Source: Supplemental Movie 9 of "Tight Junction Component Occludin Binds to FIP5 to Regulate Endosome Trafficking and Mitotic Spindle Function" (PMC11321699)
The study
The authors remove Occludin, or reduce FIP5, in mammary epithelial cells and ask what each does in epithelial branching, endosome trafficking and cell division, partly by live imaging of the HC11 mouse mammary cell line.

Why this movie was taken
It belongs to the Fip5 knockdown time-lapse set, compared with a scrambled shRNA control. The cells are most likely HC11 cells carrying Fip5 shRNA (mRNA reduced by about 40%); the file itself does not state the genotype, and similar recordings were made of Occludin-null cells. Green is most likely H2B-eGFP, marking chromosomes; red is most likely the live tubulin dye SPY650-tubulin, marking microtubules; grey appears to be transmitted light. Single panel. The printed clock, read as h:min:s, runs from 00:00:00 to 02:03:00, about 3 min per distinct frame. No scale bar is visible in the frames shown. The text at the bottom is the authors' own category label.

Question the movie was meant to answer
How do the chromosomes and spindle behave over time as a cell with reduced Fip5 goes through mitosis, and what does the cell look like at the end?

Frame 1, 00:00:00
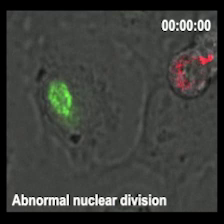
This cell, most likely an HC11 mammary epithelial cell with reduced Fip5, may be preparing for or entering mitosis. H2B-eGFP, built into nucleosomes, reports chromatin packed into coarse, bright clumps and strands, which fits prophase, although clumpy interphase heterochromatin could look similar in a single frame. The cell is still spread flat, with its nucleus close to one edge, so mitotic rounding is not evident. The sharp chromatin is probably only the part of the nucleus that lies in focus: it fades into a dimmer tail at one end, and no nucleus of the surrounding flat cells is visible at this level, so nuclear size cannot be judged.

Normally, condensed chromosomes are captured by microtubules from two spindle poles, aligned at the metaphase plate, and split between two daughters once every kinetochore is attached. FIP5 links RAB11 to recycling endosomes, and in other cells RAB11 endosomes help organise spindle poles and deliver membrane for cytokinesis. The experiment asks whether a partial loss of Fip5 disturbs these steps.

No spindle is resolved here: SPY650-tubulin is barely detectable in this cell. The strong tubulin-channel signal lies in a rounded neighbour without obvious H2B-eGFP, possibly a dying or loosely attached cell whose patches may be trapped dye rather than ordered microtubules.

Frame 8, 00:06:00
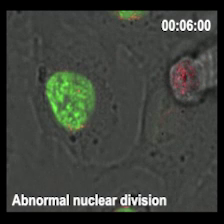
The nucleus is most likely still intact, in late G2 or prophase, with condensing chromatin held inside a smooth boundary. H2B-eGFP fills a broad, egg-shaped territory with coarse clumps and strands, some lining the nuclear edge, and the darker gaps among them may be nucleoli not yet disassembled. No chromosomes lie free in the cytoplasm, which suggests that the envelope has not broken down, and the cell remains flat.

The nucleus did not truly triple in area, as the sharp chromatin seems to do. The view at 00:03 repeats the one at 00:00, so the change spans up to 6 min, and neighbouring nuclei appear and cytoplasmic granules sharpen at the same moment. The focal plane has therefore moved, and the earlier dim tail belonged to this larger nucleus.

SPY650-tubulin now marks short patches at the narrow end of the nucleus and faint specks elsewhere around it. These may be perinuclear microtubules or a centrosomal array, but separated spindle poles are not resolved, so nothing yet speaks to a Fip5 effect.

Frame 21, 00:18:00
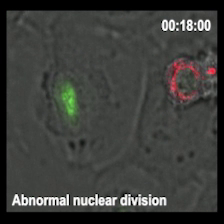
The cell most likely stays in late G2 or prophase, because through clock 00:15 H2B-eGFP still fills a smooth-edged nucleus with the same coarse clumps and dark gaps, and no chromosomes escape into the cytoplasm. Its sharply focused chromatin narrows steadily while a dim haze persists along the side facing the cell's interior, so the nucleus is probably tilting or lying obliquely across the focal plane rather than shrinking.

The slim chromatin bar at 00:18 resembles a metaphase plate, but neighbouring nuclei vanish in the same step and no spindle flanks it. It is more likely a slice near the nuclear surface, although rapid condensation cannot be excluded.

SPY650-tubulin marks one speck over the nucleus at first, then two close together by 00:12 to 00:15. These could be paired centrosomes beginning to nucleate microtubules, but this is a guess. A contour hugging the nucleus at 00:18 may hint at cell thickening before rounding. No Fip5-related defect is evident yet.

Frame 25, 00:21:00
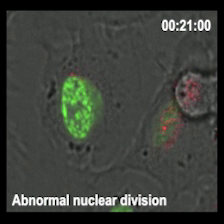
The nucleus is still intact, and the cell has not entered metaphase. H2B-eGFP again fills a broad, smooth-edged oval with dense clumps, a rim of chromatin along the edge and a dark central gap that is probably a nucleolus. A metaphase plate could not rebuild such a nucleus in 3 min, so the slim bar at 00:18 was a slice near the nuclear surface, as neighbouring nuclei reappearing in focus also suggest.

The clumps look crisp, which fits early prophase, but mouse interphase nuclei also carry bright heterochromatin foci, so G2 remains possible. A dim bulge persists on the side facing the cell's interior, probably a tilted part of the nucleus or a lobe below the plane.

SPY650-tubulin marks only faint specks at one nuclear tip, with no spindle poles resolved. The cell remains flat, so the contour at 00:18 is poor evidence for rounding.

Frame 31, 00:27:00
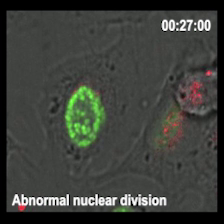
The cell now looks more convincingly in prophase: its chromatin is most likely condensing against the nuclear envelope. At 00:24 H2B-eGFP still filled the nucleus with a coarse mesh around one dark gap. By 00:27 it forms a beaded rim around a paler interior, with discrete clumps left toward one end. In other mammalian cells, prophase chromosomes often stay tethered to the envelope as they condense, giving this hollow look. The smooth outline suggests that the envelope still holds them.

Part of the change may be a deeper, more central slice, because the dim bulge facing the cell's interior has largely merged into the sharp outline. That supports a tilted nucleus rather than a separate lobe.

SPY650-tubulin strengthens slightly into one patch at the nuclear tip at 00:24, then appears as faint patches on both sides of it at 00:27. Centrosomes may be starting to separate, but the signal is too weak to establish two poles. Neither rounding nor a Fip5-related defect is evident.

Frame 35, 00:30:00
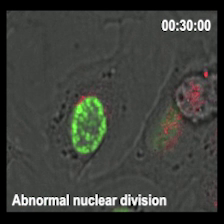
The cell is progressing through prophase, and its microtubules are probably beginning to gather at the nuclear surface before the envelope breaks down. H2B-eGFP keeps the beaded rim and paler interior seen at 00:27, and the persistence of this pattern favours chromosomes condensing against the envelope over a one-frame focus effect. The outline remains smooth and closed, so the chromosomes still appear to be contained.

SPY650-tubulin has brightened into a distinct patch against one shoulder of the nuclear tip, with a fainter haze on the opposite flank. This would fit a maturing centrosome nucleating more microtubules, with its partner moving around the nucleus, but the second site is too diffuse to call a pole.

The nucleus has shifted relative to its neighbours, and a dark contour now runs close along its other end. The cell margin may be retracting or thickening there as rounding begins, though focus also affects such contours. No division defect is visible yet.

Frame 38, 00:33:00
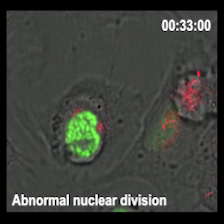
The cell is now in late prophase, close to nuclear envelope breakdown, with two centrosomes probably active at the nuclear surface. The H2B-eGFP rim has given way to crowded, short rod-like bodies, most likely individual condensed chromosomes, although a slice nearer the nuclear surface would also fill the paler interior. They stay within one compact territory, so the envelope may still be intact or only just failing. The chromosome-poor gap at one end could be a nucleolar remnant.

SPY650-tubulin now marks two patches, supporting the earlier guess of separating centrosomes: the diffuse second site has become a compact focus, seated in a new notch in the nucleus. In other cells, dynein on the envelope pulls on astral microtubules, indenting and helping tear it, which probably explains the notch.

The cell is also rounding: a thick, refractile margin now hugs one end of the nucleus, supporting the retraction suspected at 00:30. No Fip5-related defect is evident yet.

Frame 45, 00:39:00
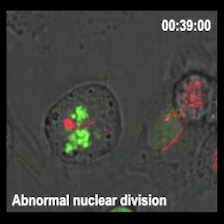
The nuclear envelope has most likely broken down, and the cell is now in prometaphase, with a small spindle forming among freed chromosomes. By 00:36 H2B-eGFP had lost its smooth nuclear outline and become a loose cluster of condensed bodies, while the flat margin drew in to a rounded cell edge. By 00:39 the chromosomes form two uneven masses joined by a thin strand.

This is not anaphase: SPY650-tubulin marks a strong pole and a faint one on opposite sides of the chromatin, and the masses flank that axis rather than moving toward the poles. In other cells, early prometaphase chromosomes often ring the nascent spindle, and a slice through such a ring would look like this.

A clump trailing toward the cell edge and a dim spot beyond the weaker pole are probably chromosomes not yet aligned. The weaker pole may simply lie out of focus, or it may nucleate fewer microtubules. Reduced Fip5 could contribute, but misalignment this early is also normal.

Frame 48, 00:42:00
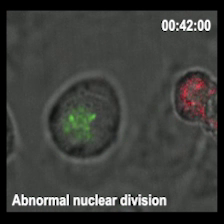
The cell is most likely still in prometaphase, and it has now rounded up enough to stand above its flat neighbours. The neighbouring flat cell's nucleus has vanished while this cell keeps a thick, refractile margin, so the plane has probably moved up toward the top of the cell. In other cells, actomyosin tension and osmotic pressure drive this rounding, making room for the spindle.

The fading H2B-eGFP therefore does not mean that the chromatin has decondensed or been lost. A dim haze with two small bright bodies now spans the place where the gap between the two chromosome masses lay. Some chromosomes probably sit high in the cell, which weakly supports a ring arching over the spindle, although blur from below could also fill the gap. The two bodies may be chromosome arms or unaligned chromosomes.

SPY650-tubulin shows no poles at this level, and a spindle lying below would explain that better than collapse within 3 min. Neither alignment nor a Fip5-related defect can be judged here.

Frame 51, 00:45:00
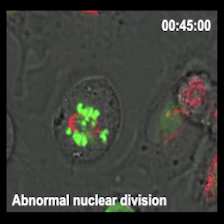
The cell is in prometaphase with a bipolar spindle that has not yet gathered all its chromosomes. With the plane back at spindle level, SPY650-tubulin marks two arrays facing each other, confirming that the spindle had not collapsed at 00:42. The weaker array is now a broad crescent, so it is probably a true pole that is tilted out of focus or carries fewer microtubules.

H2B-eGFP resolves separate, thick condensed chromosomes in two main groups on either side of the short spindle, with small bodies between them. This supports a ring of chromosomes around the spindle, although some of the central bodies may lie within it.

One clump sits outside the weaker pole and a smaller body beside the stronger one. In other cells, dynein draws such chromosomes poleward and CENP-E then carries them to the equator. About 9 min after probable envelope breakdown, this could be normal delay; only persistence would suggest a congression defect, and a link to Fip5 remains a guess.

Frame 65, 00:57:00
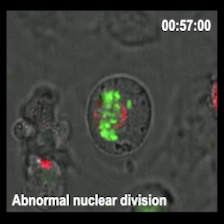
The cell is still in prometaphase: most chromosomes are gathering at the spindle equator, but alignment remains incomplete about 21 min after probable envelope breakdown. By 00:48, H2B-eGFP bodies had lined up in a narrow column between two SPY650-tubulin arrays, leaving a clump near one pole. The column then bent around the other, stronger array at 00:51 to 00:54, probably because the spindle tilted or some chromosomes were still being pulled poleward.

By 00:57, two tubulin crescents again flank a loose, broad band, showing a bipolar but immature plate. This is the same cell after a shift in field, because its neighbours have moved together with it. A rounded neighbour that had sat at the edge of view is now dividing itself, with blebbing lobes and a bright tubulin bar at their junction.

One body lies beyond a pole, perhaps from the earlier outlying clump, though continuity is unproven. Unattached kinetochores would normally sustain the checkpoint, and no anaphase is visible. In the companion recording, a scrambled-control cell had separated its chromosomes by about 21 min, so this cell is beginning to run late. A ragged plate alone says little, however, since the shFip5 cell there also had one shortly before normal separation. A Fip5 link remains a guess.

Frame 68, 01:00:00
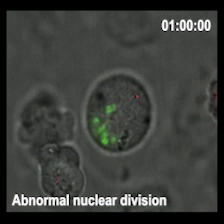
The cell is most likely still in prometaphase, seen now in a slice nearer its top: the flat neighbour's nucleus has vanished, and this cell again shows the thick, bright margin it had at 00:42. The missing chromatin and spindle therefore need not mean chromosome loss or microtubule collapse.

At this level, H2B-eGFP marks a loose, curved row of condensed bodies close to one side of the cortex, with a small pair set apart toward the cell's interior. The row is probably the upper edge of the broad band seen at 00:57, so the plate seems to be tilted or curved through the cell's depth. A tight, upright plate would give a straighter bar, so the scatter weakly supports incomplete alignment. No two separating chromatin masses suggest anaphase.

SPY650-tubulin shows only a speck near the opposite cortex, which could be trapped dye or a small microtubule focus; an extra pole is not established. The outlying body from 00:57 cannot be followed here, and a Fip5 effect cannot be judged.

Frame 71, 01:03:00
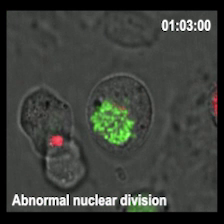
The cell is still in mitosis before anaphase, with its condensed chromosomes held in one broad mass about 27 min after probable envelope breakdown. At this deeper level, H2B-eGFP resolves many packed, short bodies with a knobbly edge and small gaps. No smooth outline suggests that an envelope has re-formed, so exit from mitosis without division is unlikely so far. The sparse row at 01:00 was most likely only the upper fringe of this mass, so no chromatin was lost or regained.

The mass could be a metaphase plate tipped toward face-on, or a prometaphase cluster that never tightened. SPY650-tubulin shows just a faint streak along the edge facing the cell's interior, perhaps part of one spindle array. A face-on plate would put the poles above and below this plane, so the missing second pole does not establish a monopolar spindle.

The chromosomes sit off-centre in a still-round cell with no furrow. Spindle mispositioning is possible, but a Fip5 link remains a guess.

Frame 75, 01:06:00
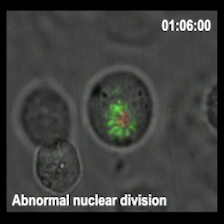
The chromosomes are now arranged radially around a core of microtubules, most likely a rosette seen down the axis of a spindle pointing steeply out of the imaging plane. H2B-eGFP marks rod-like bodies fanning outward like petals, and SPY650-tubulin fills the off-centre hollow they surround. This favours the tipped, near face-on reading of the 01:03 mass over a disordered cluster. In other cells, centromeres face the spindle while polar ejection forces push the arms outward, giving this pattern.

The apparent thinning of the mass is probably a higher slice, since the neighbours have also changed focus, so chromatin loss is not implied. A monopolar spindle would also make a rosette, but two arrays were seen earlier; collapse is possible but unproven. Early anaphase viewed end-on cannot be excluded either, because a second chromosome set could lie below.

A faint H2B-eGFP body apart from the rosette may be a misaligned chromosome, about 30 min after probable envelope breakdown. The cell remains round, without a furrow.

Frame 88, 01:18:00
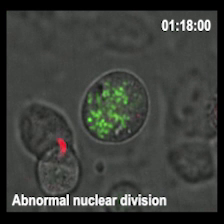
The cell still has condensed chromosomes about 42 min after probable envelope breakdown, but they no longer form an organised plate. At 01:18 H2B-eGFP marks many discrete bodies dispersed through much of the cytoplasm, some close to the cortex. The narrow column at 01:09 to 01:12 and loose cluster at 01:15 were probably higher slices. The cell margin and flat neighbours sharpen at 01:18, so a deeper view exaggerates the speed of scattering; even so, the chromosomes are far looser than in the deep mass at 01:03.

Two compact sets are absent, arguing against normal anaphase. Attachments may have failed, or the spindle may have weakened; SPY650-tubulin resolves only a speck here, though microtubules above or below this plane would be missed. In human cells, chromosomes also scatter through cohesion fatigue after extended arrest with aligned chromosomes (PMC3149067), but no tight plate was seen here, so that fit is weak. Chromatin fragmentation in a dying cell is less likely while the cortex stays smooth. These failures fit the authors' abnormal-division label, but not specifically Fip5 loss.

The pair of cells that was blebbing at 00:57 is now smooth, and the strong tubulin bar joining them is probably a midbody bridge. It stains brightly while this cell's spindle does not, so the dye is still working in this field.

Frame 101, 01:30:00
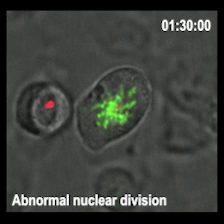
The cell has begun to change shape while its chromosomes, still condensed, draw together rather than separating into two sets, about 54 min after probable envelope breakdown. At 01:21 H2B-eGFP rods radiate around a faint SPY650-tubulin focus, with more chromosomes to one side, so microtubules still organise at least some chromosomes and wholesale spindle loss is unlikely. The rods remain spread at 01:24.

By 01:27 to 01:30 the chromosomes pack around weak tubulin streaks, with arms pointing outward, and the round cortex lengthens into an oval with a broad, chromatin-free bulge at one end. In other cells, falling Cdk1 activity at mitotic exit lets the cortex polarise and elongate, so exit may be starting. Outward arms around one centre could mean chromosomes converging on a single dominant pole, or a spindle viewed obliquely. Arrested cells also deform, and no clear furrow is visible.

The neighbouring pair rotates over itself with its tubulin focus intermittently visible, still compatible with a midbody. That focus is bright at 01:30, so bleaching does not explain the weak spindle signal here. A specific Fip5 effect remains unproven.

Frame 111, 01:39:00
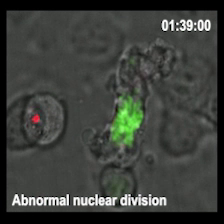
The cell is most likely leaving mitosis and trying to divide with its chromosomes unseparated, about 63 min after probable envelope breakdown. The oval first stretches and tapers, with small protrusions at both tips by 01:33. By 01:36 both ends bleb vigorously, and by 01:39 the cortex has narrowed around the central chromatin, leaving lumpy lobes beyond it. In other cells, falling Cdk1 activity lets RhoA drive equatorial actomyosin contraction, while polar blebs release cortical pressure. This strengthens the mitotic-exit reading at 01:30.

H2B-eGFP shows no two poleward sets: the outward-pointing arms pack into one dense block filling the waist. Their outlines blur by 01:39, through crowding, focus change or early decondensation. A small body beside the mass at 01:36 and faint signal in one lobe at 01:39 may be stray chromosomes.

SPY650-tubulin remains too faint to show a central spindle. Mitotic death could also cause blebbing, but the two-ended pattern favours attempted cytokinesis, and the neighbouring pair blebbed in the same way at 00:57 before becoming two smooth cells by about 01:03. A Fip5-specific cause remains unproven.

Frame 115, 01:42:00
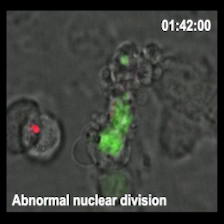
The attempted division is now probably deforming the unseparated chromatin, about 66 min after probable envelope breakdown. The block that filled the waist at 01:39 has become a longer, bent mass, with a dense part bulging into one lobe and a looser part still held in the narrow neck. Cortical contraction and pressure probably squeeze it along the cell, since no two matched sets have moved to opposite poles; a very late anaphase with heavily bridged chromatin remains possible.

The faint H2B-eGFP signal in the far lobe is now a compact, bright body, supporting a stray chromosome or small chromosome group cut off from the main mass. In other cells, such isolated chromatin often forms a micronucleus.

Blebs now crowd both lobes, including one large, clear bleb where the membrane has probably detached from its actin cortex. Mitotic death cannot yet be excluded, but blebbing alone is weak evidence for it, given the neighbouring pair that blebbed and then smoothed. SPY650-tubulin shows only a faint streak beside the chromatin in the neck, perhaps remnant spindle microtubules. A Fip5-specific cause remains unproven.

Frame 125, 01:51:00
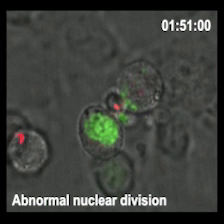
The cell has completed furrowing but shared its chromosomes very unequally, about 75 min after probable envelope breakdown. By 01:45 the H2B-eGFP mass has split: most chromatin lies in one lobe, some is caught in the neck, and small bodies sit in the other. SPY650-tubulin brightens abruptly in the neck, then becomes a bent bar and by 01:51 a compact spot between the daughters. This is most likely central-spindle microtubules compacted by the furrow into a midbody.

Blebs retract and two smooth, rounded daughters appear, which weakens the mitotic-death reading. One carries a broadening, spongy chromatin mass, probably decondensing as a nucleus re-forms. The other is nearly empty, with scattered pieces mainly near the bridge and another piece between the cells. These pieces could form micronuclei, and in other cells chromatin trapped in a bridge delays abscission, which is not shown here.

Furrow ingression therefore worked while segregation failed; a Fip5-specific cause remains unproven.

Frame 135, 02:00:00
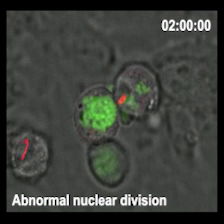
The two daughters are settling into an unequal outcome while probably still joined by a midbody, about 84 min after probable envelope breakdown. SPY650-tubulin changes from a bent focus to a short, thick bar where they meet, as expected of bundled bridge microtubules, and the cells draw together as the gap closes. A boundary remains between them, so the furrow has not visibly regressed; abscission is not shown.

One daughter keeps most of the H2B-eGFP chromatin in a rounder, spongy mass. Its gaps fit decondensation, but its lobed edge leaves a complete nucleus unproven. The other holds only small clusters, one now deeper inside the cell, probably future micronuclei. This daughter likely lacks much of the genome, and its sister may be near-tetraploid.

The piece between the cells is now seen inside a small membrane-bound pocket, probably a bleb that trapped chromatin; its later dimming may be focus. The outcome fits failed segregation with working furrowing, without isolating Fip5's role.

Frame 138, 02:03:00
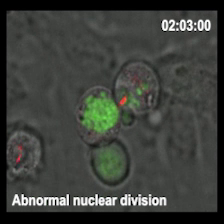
The division ends here with two very unequal daughters, probably still joined by a midbody, about 87 min after probable envelope breakdown. SPY650-tubulin keeps its short, thick bar at their contact, and the boundary holds, so the movie shows neither abscission nor furrow regression.

H2B-eGFP in the chromatin-rich daughter, about 95% of the signal in this plane, still forms a knobbly, spongy mass with no smooth rim, so complete nuclear reassembly remains unproven. Its sister's cluster now appears as several small bodies, either from a different slice or from loosely packed chromosomes; without a nucleus-sized mass, micronuclei remain its likely fate. Faint tubulin specks among them may be regrowing interphase microtubules. The membrane pocket still holds dim chromatin.

The dimly labelled cell touching the chromatin-rich daughter is a neighbour, not a third product, because it was already there before the furrow formed. Furrowing thus outlasted a failure of alignment and segregation. Reduced Fip5 could contribute through spindle organisation, but the shFip5 cells in the companion control recordings separated their chromosomes into two sets, so this outcome does not follow in every such cell, and one cell cannot establish the cause.

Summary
In mitosis, microtubules capture condensed chromosomes, align them between two poles and separate them before an actomyosin furrow splits the cell. Here, H2B-eGFP chromatin condensed inside a smooth nucleus, most clearly as a beaded rim at 00:27-00:30. SPY650-tubulin gathered at the nuclear surface, and the envelope probably broke down by 00:36 as the cell rounded. A bipolar spindle was visible at 00:45 and 00:57, but chromosomes formed only a loose band with outliers. They later appeared radial (01:06), dispersed (01:18), then clustered around weak tubulin (01:21-01:30), although changing focus exaggerates some transitions. Without two poleward sets becoming visible, the cell elongated around 01:30, then blebbed and furrowed from 01:36, about 60 min after envelope breakdown. By 01:45 most chromatin lay on one side, and by 01:51 tubulin was compacted into a probable midbody. At 02:03 one daughter held about 95% of the in-plane chromatin signal, the other small pieces. Furrowing therefore proceeded although segregation had failed.

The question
The movie answers the descriptive question partly. It shows incomplete alignment despite two spindle arrays (00:45, 00:57), persistently disorganised chromosomes (01:18-01:30), and furrowing around an unseparated mass (01:39). The endpoint is clearest: two very unequal daughters, with scattered chromatin in one and a probable midbody between them (01:51-02:03). Spindle behaviour is less clear, because tubulin is weak from 01:00 to 01:42 and focal shifts may hide poles; a neighbour's midbody stays bright, so bleaching is not the reason. Whether the spindle collapsed, tilted or lost attachments stays open. Abscission and complete nuclear reassembly are not shown. In the companion recording, a scrambled cell separated its chromosomes about 21 min after losing its round nucleus, so this cell was clearly delayed. The shFip5 cell beside it separated within about 18 min of its last round nucleus, so failure is not the rule. One cell, chosen as abnormal and of inferred genotype, cannot show that reduced Fip5 caused this.

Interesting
1. The chromosomes became radial around weak tubulin (01:06, 01:21-01:30) after two arrays had been present. The poles may have collapsed together; a tilted spindle is also possible. Cohesion fatigue is less likely, since it follows extended arrest with aligned chromosomes (PMC3149067) and no tight plate was seen. My confidence in collapse is low. Full z-stacks with centrosome and kinetochore markers would distinguish these.

2. The cell began cytokinesis without visible anaphase (01:30-01:51). Checkpoint slippage or premature silencing could explain this, though a heavily bridged anaphase could be missed. Its blebbing is not itself a sign of death, since a neighbour blebbed similarly at 00:57 and became two smooth cells. I am fairly sure that segregation failed, but unsure why. A cyclin B1 reporter, MAD1 or MAD2 imaging and MPS1 inhibition would test checkpoint control, alongside many scrambled and shFip5 cells and Fip5 rescue.

3. A small membrane pocket between the daughters seems to contain chromatin (02:00-02:03). A bleb during furrowing may have trapped it, removing DNA from both daughters. Confidence is moderate for chromatin and low for its origin. A membrane marker with z-stacks, followed by longer imaging, would show whether it stays connected, rejoins or is lost.

